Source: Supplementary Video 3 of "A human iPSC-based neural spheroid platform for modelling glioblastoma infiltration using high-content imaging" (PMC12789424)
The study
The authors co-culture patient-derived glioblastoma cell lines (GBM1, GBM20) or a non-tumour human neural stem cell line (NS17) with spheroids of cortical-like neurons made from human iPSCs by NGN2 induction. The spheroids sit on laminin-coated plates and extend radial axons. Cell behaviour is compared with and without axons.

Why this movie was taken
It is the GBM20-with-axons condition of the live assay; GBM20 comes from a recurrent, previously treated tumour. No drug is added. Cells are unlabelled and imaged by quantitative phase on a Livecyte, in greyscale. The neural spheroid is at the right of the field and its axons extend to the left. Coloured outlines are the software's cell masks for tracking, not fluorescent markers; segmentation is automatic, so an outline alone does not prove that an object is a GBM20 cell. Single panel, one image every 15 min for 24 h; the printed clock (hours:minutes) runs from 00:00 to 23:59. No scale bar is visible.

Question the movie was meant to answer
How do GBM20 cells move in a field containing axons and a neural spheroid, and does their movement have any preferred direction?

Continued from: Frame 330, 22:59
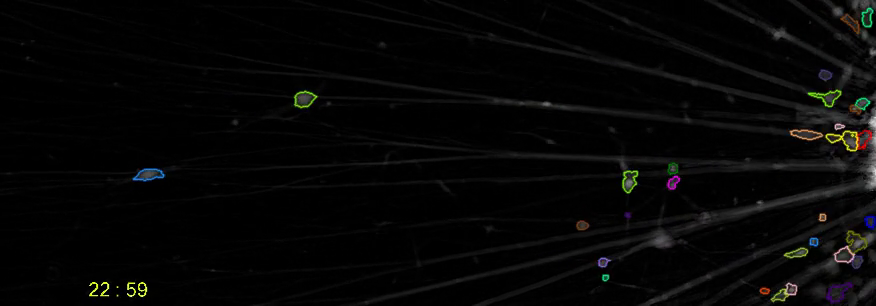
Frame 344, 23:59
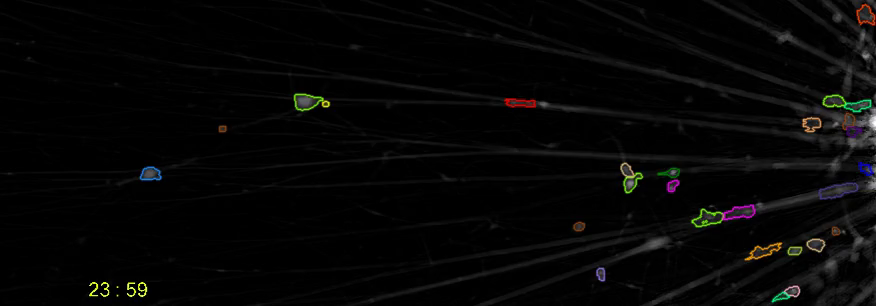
The star-shaped body commits to outward polarity in the last hour, while the other candidates mostly pull in. Compact at 22:59, it draws out a long, thick process along the lower bundle from 23:14 and ends as a spindle tapering away from the spheroid; its soma moves outward by only about a fifth of its length, so protrusion runs ahead of traction. The outline added ahead of it at 23:29 probably covers this process together with axon.

The distal cell stays in place and shortens as its outer process withdraws, mostly after 23:44, probably through myosin contraction once its outward polarity weakens. A spindle below the spheroid also pulls in its outward process without moving. At the upper margin, another cell withdraws its outward process and edges inward until it touches its neighbour.

The axon-junction body keeps a blunt point inward along the axons and lengthens it by 23:59 toward a compact object, with little soma movement. The crescent cell's soma stays put, so the traction I suggested did not become a crossing. A compact neighbour sends a thin process toward its upper lobe by 23:29, then partly withdraws it; some of that outline may be axon. New outlines nearer the spheroid mostly enclose existing material.

Over 24 hours, axons guide repeated movement in both directions but do not confine cells. These few candidates show no consistent inward or outward preference.

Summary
Axons from the neural spheroid, with the laminin-coated plate between them, give motile cells two adhesive surfaces. Cells probably advance by actin-driven protrusion, integrin grip and myosin-driven rear retraction. Four candidates can be followed for hours. The distal cell crawls inward in bursts along outer axons, nearly five body lengths by 10:14. It reverses outward after 10:29, inward after 17:14 and outward again after about 21:00, and finally stalls and shortens by 23:59. The axon-junction body shifts inward, turns outward around 04:30–07:59, slides off its branch from about 10:30, rounds up, briefly spreads on the next bundle around 16:44 and ends outward of its start.

A third cell enters from below at 08:44, climbs onto the lower bundle by 12:14, leaves its far side by 14:44 and almost reaches the central bundle, about four body lengths mostly across the axons. The star-shaped body creeps inward until about 14:00, sends a process to the next bundle, and from about 18:00 follows it and travels outward about two body lengths.

Axons thus act as tracks that hold cells loosely, while polarity appears to be set cell by cell. The tracks also move: swellings in the proximal bundles slide toward the spheroid, so slow inward creep there can be passive. Margin cells crowd and reshape, but unstable outlines prevent reliable tracking. No division is resolved.

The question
The movie answers partly. Candidate GBM20 cells move intermittently, and the longest runs follow the radial axons, so there is a preferred axis but not an exclusive one. No shared inward or outward direction is established: at 23:59 the distal cell is well inward of its start, the axon-junction and star-shaped bodies are outward of theirs, and the third cell has gone mainly sideways. In the companion axon-free GBM20 movie, ten of twelve cell tracks of at least six hours stayed within about one distal-cell length of their start, whereas the distal cell here ranges over nearly five; this fits guidance by axons. Few tracks, uncertain identities and one field per condition preclude a population conclusion or proof of cause. More outlines appear near the spheroid later, but newly detected material could explain them.

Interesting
First, the distal cell reverses three times without turning around, and its first reversal follows stretching at both ends (10:14–11:14). Human U87 glioma cells forced into a bipolar shape on narrow adhesive patterns also oscillate, and blocking myosin II reduces this (PMC3972233), so confinement to a thin axon track may itself cause the switching. The reversals are clear; the mechanism is a guess. Myosin II inhibition, or Rac and myosin biosensors, could test it.

Second, one cell crosses the lower bundle and then follows a faint strand, and another moves its soma to the next bundle only after a process has reached it (13:44–19:59). Cells may choose tracks by probing with long processes. The paths are clear; whether the crossing strand is neurite or the cell's own process is not. Separate tumour-membrane and axon labels, then laser cutting of the strand, would test it.

Third, axonal swellings in the central bundle slide inward by about two distal-cell lengths after 04:30, at a nearly constant rate, while distal landmarks stay put. Similar sliding occurs in the companion movies of GBM1 and NS17 with axons, so it is probably a property of the neural culture, not of GBM20. Axon contraction (PMC10999686) or pulling by the spheroid (PMC5478281) could cause it. The sliding is well supported, its cause open. Tracking axon landmarks beside each cell and subtracting their motion would show whether any apparent inward bias is real.

The axon-junction body, mostly round from about 12:29 yet still sliding between bundles, may use weak-adhesion, amoeboid-like movement; stress or a delayed cell cycle are alternatives, which viability and cell-cycle reporters would separate.

